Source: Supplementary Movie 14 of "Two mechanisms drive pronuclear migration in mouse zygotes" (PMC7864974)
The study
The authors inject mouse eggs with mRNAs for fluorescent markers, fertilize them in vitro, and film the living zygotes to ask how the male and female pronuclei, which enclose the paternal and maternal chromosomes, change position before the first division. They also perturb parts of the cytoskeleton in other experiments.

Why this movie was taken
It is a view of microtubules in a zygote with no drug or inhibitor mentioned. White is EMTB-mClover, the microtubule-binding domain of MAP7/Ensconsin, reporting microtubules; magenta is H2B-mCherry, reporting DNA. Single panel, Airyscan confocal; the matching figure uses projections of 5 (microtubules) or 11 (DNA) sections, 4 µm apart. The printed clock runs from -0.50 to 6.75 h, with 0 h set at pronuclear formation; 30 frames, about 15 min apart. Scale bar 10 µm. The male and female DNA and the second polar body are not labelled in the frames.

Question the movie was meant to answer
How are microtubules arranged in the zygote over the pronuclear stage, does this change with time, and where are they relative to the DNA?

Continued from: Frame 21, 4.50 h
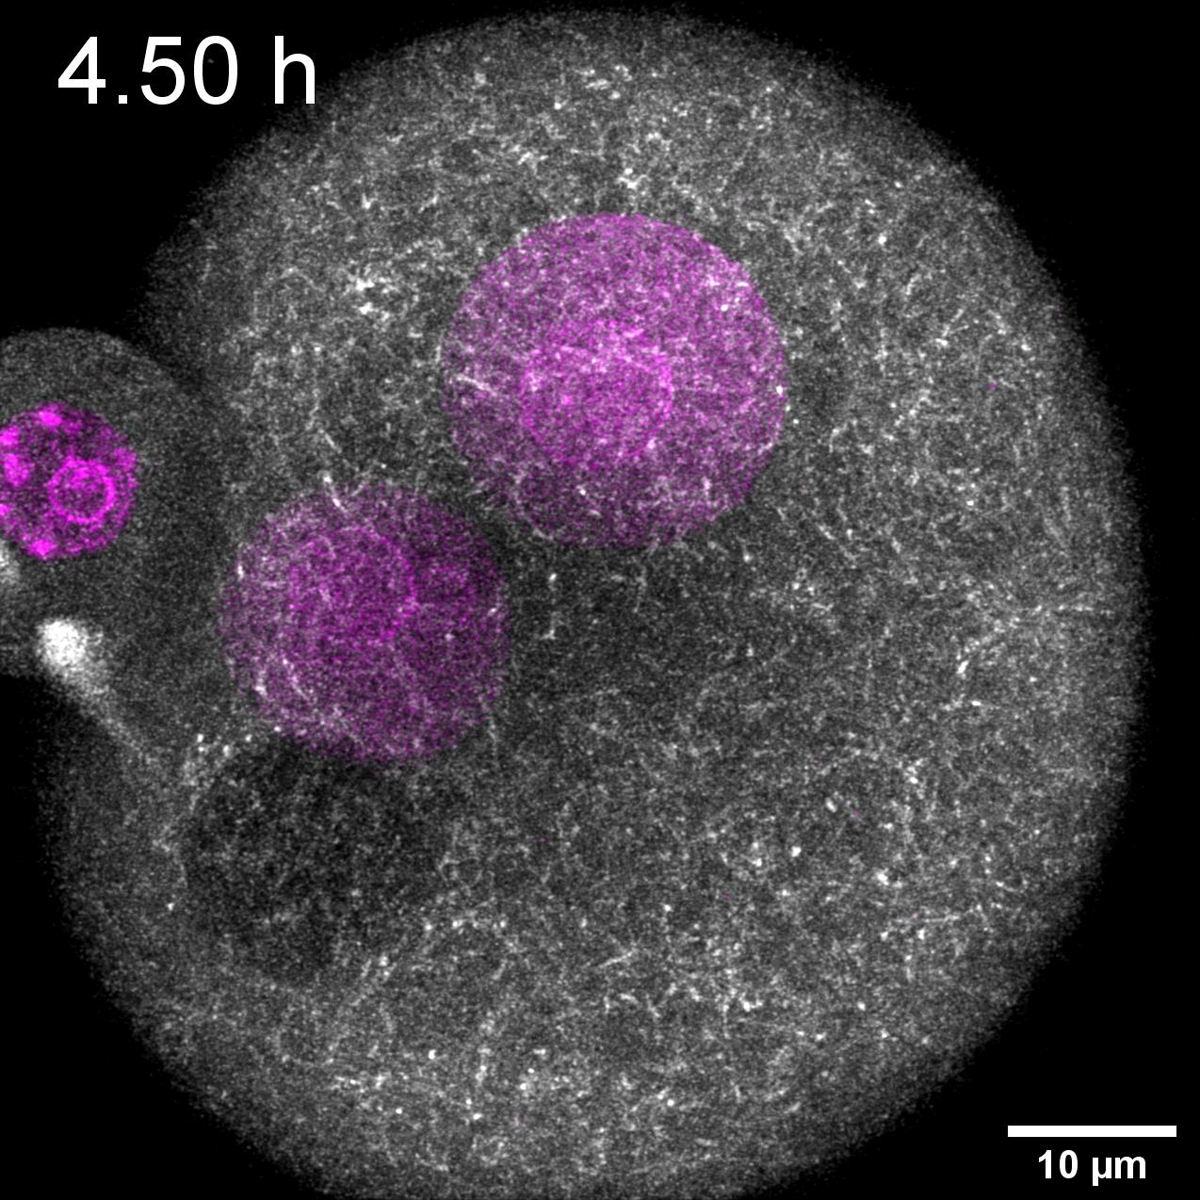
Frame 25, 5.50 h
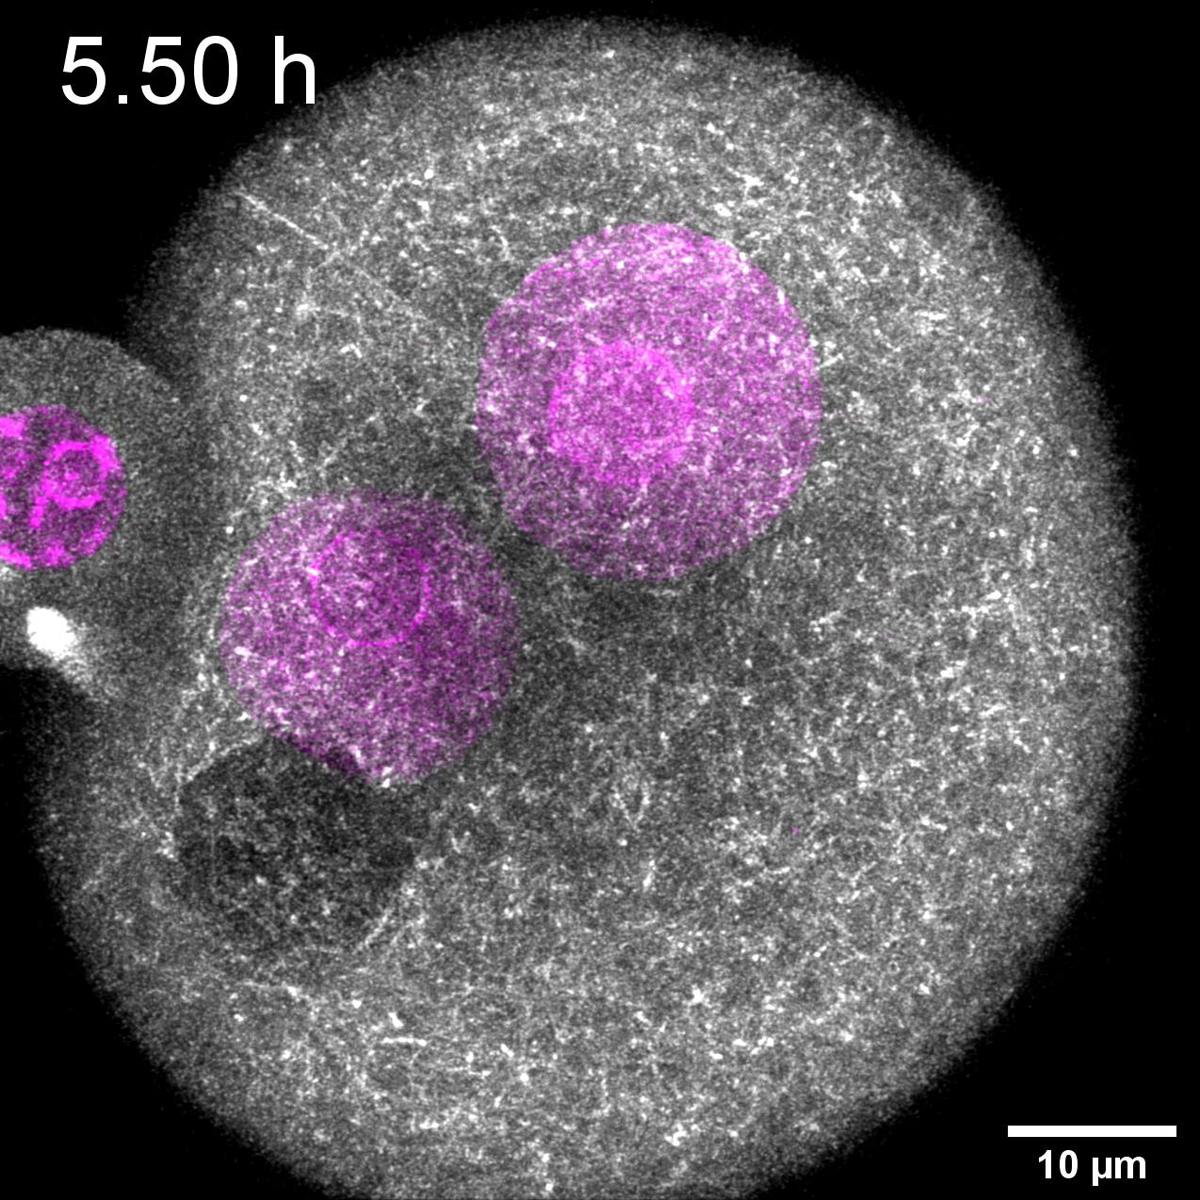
The zygote's pronuclei pause in their convergence and sit side by side in a mesh without visible asters. Separation holds at about 21–22 µm and the gap near 2–2.5 µm, while the pronuclei grow by only about 0.5 µm. The male still drifts about 2 µm, but sideways relative to the female, away from the polar-body side; the female shifts only about 0.5 µm. Inward forces may now be nearly balanced, or something may impede contact. The female still abuts the round EMTB- and H2B-poor region, probably injected oil, which could be a passive obstacle on its far side from the male.

EMTB brightens by about 40% over the hour in the zygote while individual filaments stand out less from their background, so much of the rise may be unbound or newly made probe. Microtubules remain sparse between the pronuclei. A straight bundle near the cortex, where one recurred earlier beside the male, is visible again from 5.25 h and organizes no aster.

The bundle beside the polar body loses its tail into the zygote between 4.75 and 5.00 h. Midzone microtubules may be disassembling, but the tail has come and gone before, so a change in tilt is also possible. In both pronuclei, H2B rims around the nucleolus precursor bodies sharpen, consistent with continuing perinucleolar chromatin organization.

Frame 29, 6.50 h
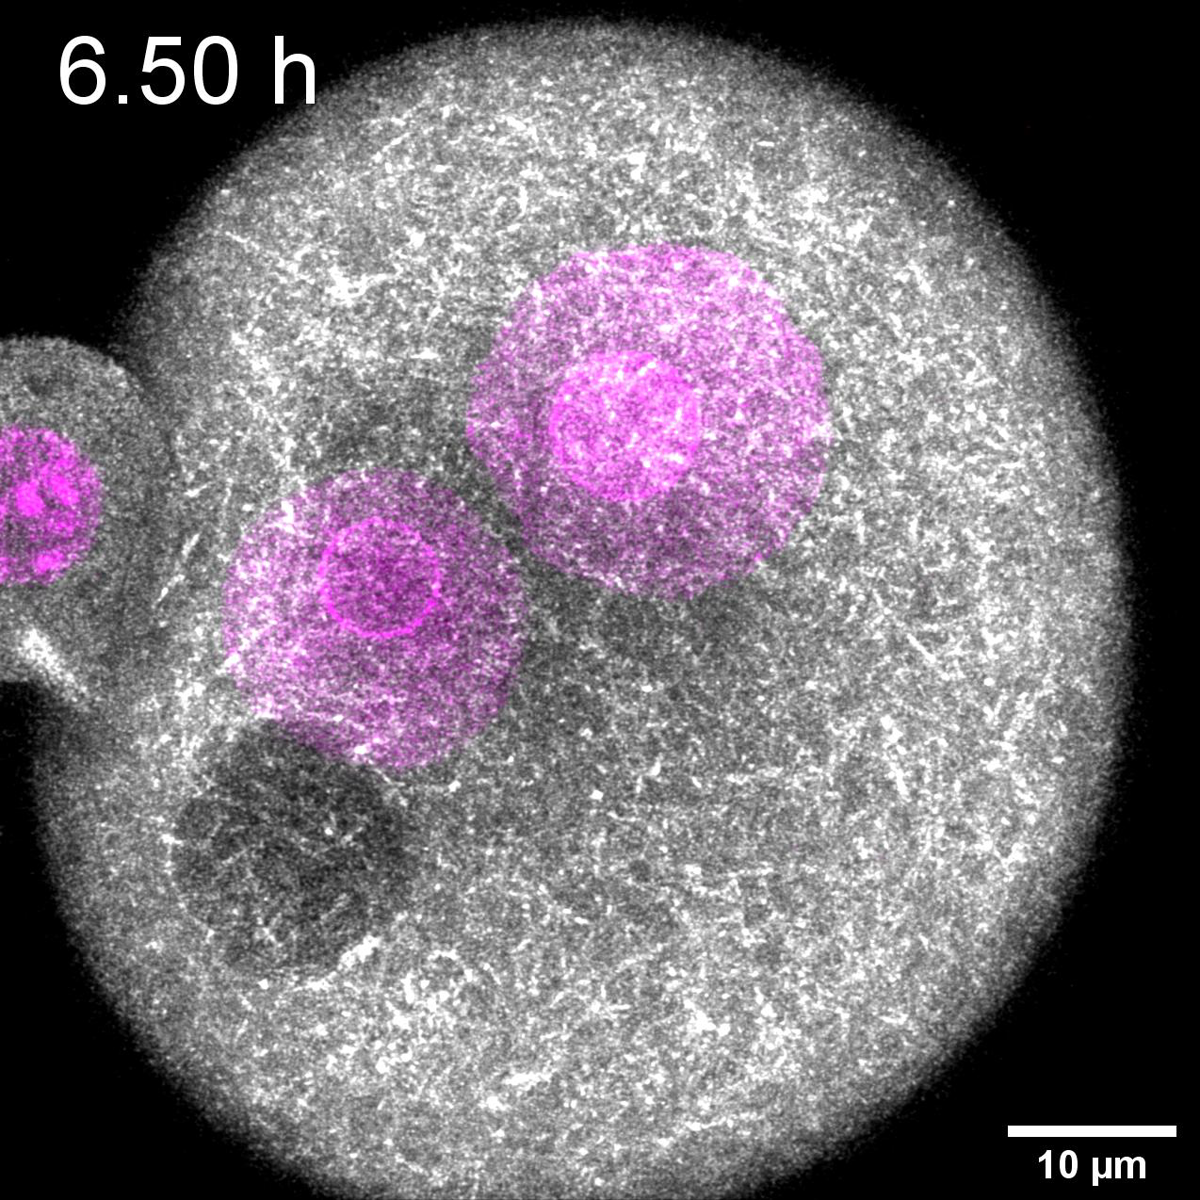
The zygote's pronuclei resume a slow approach and almost touch, still without a visible aster at either one or a shared bundle between them. Each shifts roughly 1 µm toward the other, so separation falls from about 22 to 20 µm, most of it by 6.00 h. With slight growth, the gap narrows from about 2.4 to about 0.5 µm in projection. Dynein on short microtubules or actin-based forces remain possible.

The microtubule mesh continues its steady brightening, especially in the peripheral cytoplasm, and stays sparse between the pronuclei. The rise has no clear onset in this hour, the texture does not coarsen measurably, and the polar body also brightens although its pronuclear-stage array is not part of this mesh. Accumulating EMTB is therefore a likely contributor, and more polymer cannot be inferred.

The male's nucleolus precursor body stands out as an H2B-filled disc, whereas the female's is mainly a rim; perinucleolar chromatin seen face-on in projection could explain this. Beside the polar body, the remaining compact microtubule bundle looks dimmer at 6.50 h than at 6.25 h; a single dim time point could be a depth shift as easily as disassembly.

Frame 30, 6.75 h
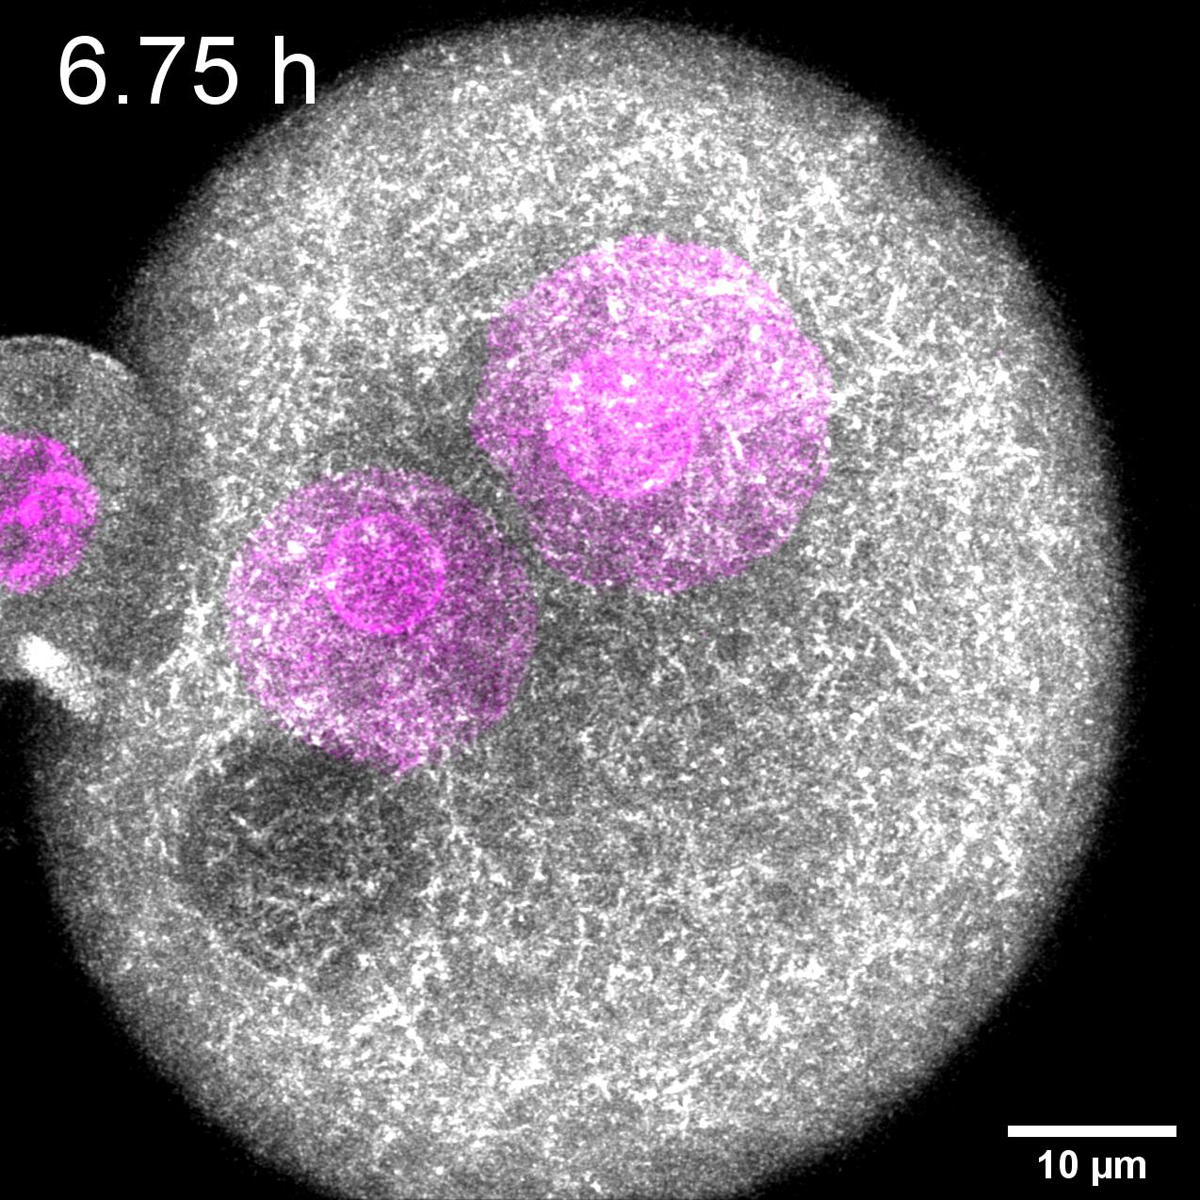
The zygote ends the movie with its pronuclei nearly touching but still separate, at an unchanged separation of about 20 µm and a gap of roughly 0.5 µm in projection. Short, variably oriented microtubules persist in the surrounding mesh, denser peripherally and sparse between the pronuclei, with no visible aster or shared bundle. More filaments now overlie the male pronucleus and the EMTB-poor region, probably because the cell shifted slightly in depth.

That shift could also explain why the female's nucleolus precursor body now looks more filled with H2B, supporting a projection effect rather than a difference between parental genomes. The compact bundle beside the polar body is bright again, so its dimming at 6.50 h was transient.

Overall, microtubules pass from scattered acentriolar asters, one met by the male pronucleus, to a dispersed mesh in which both pronuclei continue inward. No aster is seen during late convergence, so persistent asters may be unnecessary for it, but one outside the imaged depth is not excluded and the forces remain untested here.

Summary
The zygote leaves meiosis without canonical centrosomes and builds, then disperses, a multipolar microtubule array while two growing pronuclei move inward. At -0.50 h EMTB is diffuse. By 0–0.50 h scattered asters form, probably at acentriolar organizing centres, and both DNA masses round into pronuclei. The probable male pronucleus moves about 10 µm inward between 0 and 0.25 h as its surface bulge flattens. It then approaches one aster, closing to about 2 µm by 1.50 h and meeting it by about 1.75 h. The female moves inward without a visible aster of its own. From about 2.25 to 2.75 h most asters give way to a fine mesh of short, variably oriented microtubules; the last focus, over the male, is gone by 3.75 h. Convergence continues, pauses between about 4.50 and 5.50 h and resumes. Separation falls from about 36 µm at 0.50 h to 20 µm, leaving the pronuclei almost touching at 6.75 h. Dynein and actin are candidate drivers, untested here.

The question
The movie answers the question clearly for overall organization and partly for contact with DNA. Microtubules first form several asters scattered through the cytoplasm, none centred on a pronucleus (0.50–1.50 h). One lies beside the male, with a bundle along its surface at 1.50 h. By 3.50 h a dispersed mesh has largely replaced them, and by 5.50 and 6.75 h it fills the cytoplasm, denser peripherally and sparse between the pronuclei. No persistent aster is seen linking them, although one outside the imaged depth is not excluded. Filaments overlying DNA are probably on or above the envelopes, because projection superimposes depths. EMTB signal rises steadily from about 3.25 h to more than double, the polar body brightens too, and filament contrast falls, so probe accumulation is likely and polymer mass is uncertain. A vehicle-treated zygote in a companion movie also builds scattered asters, but there one overlies the middle of the male from about 1.5 to 2.0 h, so where the male meets its aster varies; that recording ends too early to check the mesh stage.

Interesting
First, the male's fastest move coincides with bulge flattening (0–0.25 h) and then slows sharply. The cortex, probably through actin, may push it inward. Companion movies support this: a male still jumps inward from the cortex in nocodazole, whereas one stays at the cortex for 2 h in cytochalasin D. I am fairly confident of the link, less so of whether flattening itself or other actin forces dominate; fast imaging with acute local actin or myosin inhibition would test it.

Second, H2B marks round intranuclear bodies by 2.50 h that merge, fade from 3.25 h, then form rims from 4.25 h and later appear to fill. Nucleolus precursor bodies are known to fuse in mouse pronuclei (PMC6101414) and to gain heterochromatin rings (PMC7348780); they may store excess histone before chromatin organizes around them. The rims and merging are convincing; storage is speculative, and late filling may be projection. Single-section imaging with a nucleophosmin marker, a DNA dye and varied H2B dose would help.

Third, an EMTB-poor region roughly 14 µm across lies beside the female pronucleus from -0.25 h onward. Its size and smooth round outline match an oil droplet seen in a companion movie of these injected eggs, so it is probably a residue of microinjection rather than an organelle. It could still be a passive obstacle or a tracer of cytoplasmic flow. Its persistence is clear, its identity probable and its effect unknown; transmitted light and zygotes without a droplet would test this.

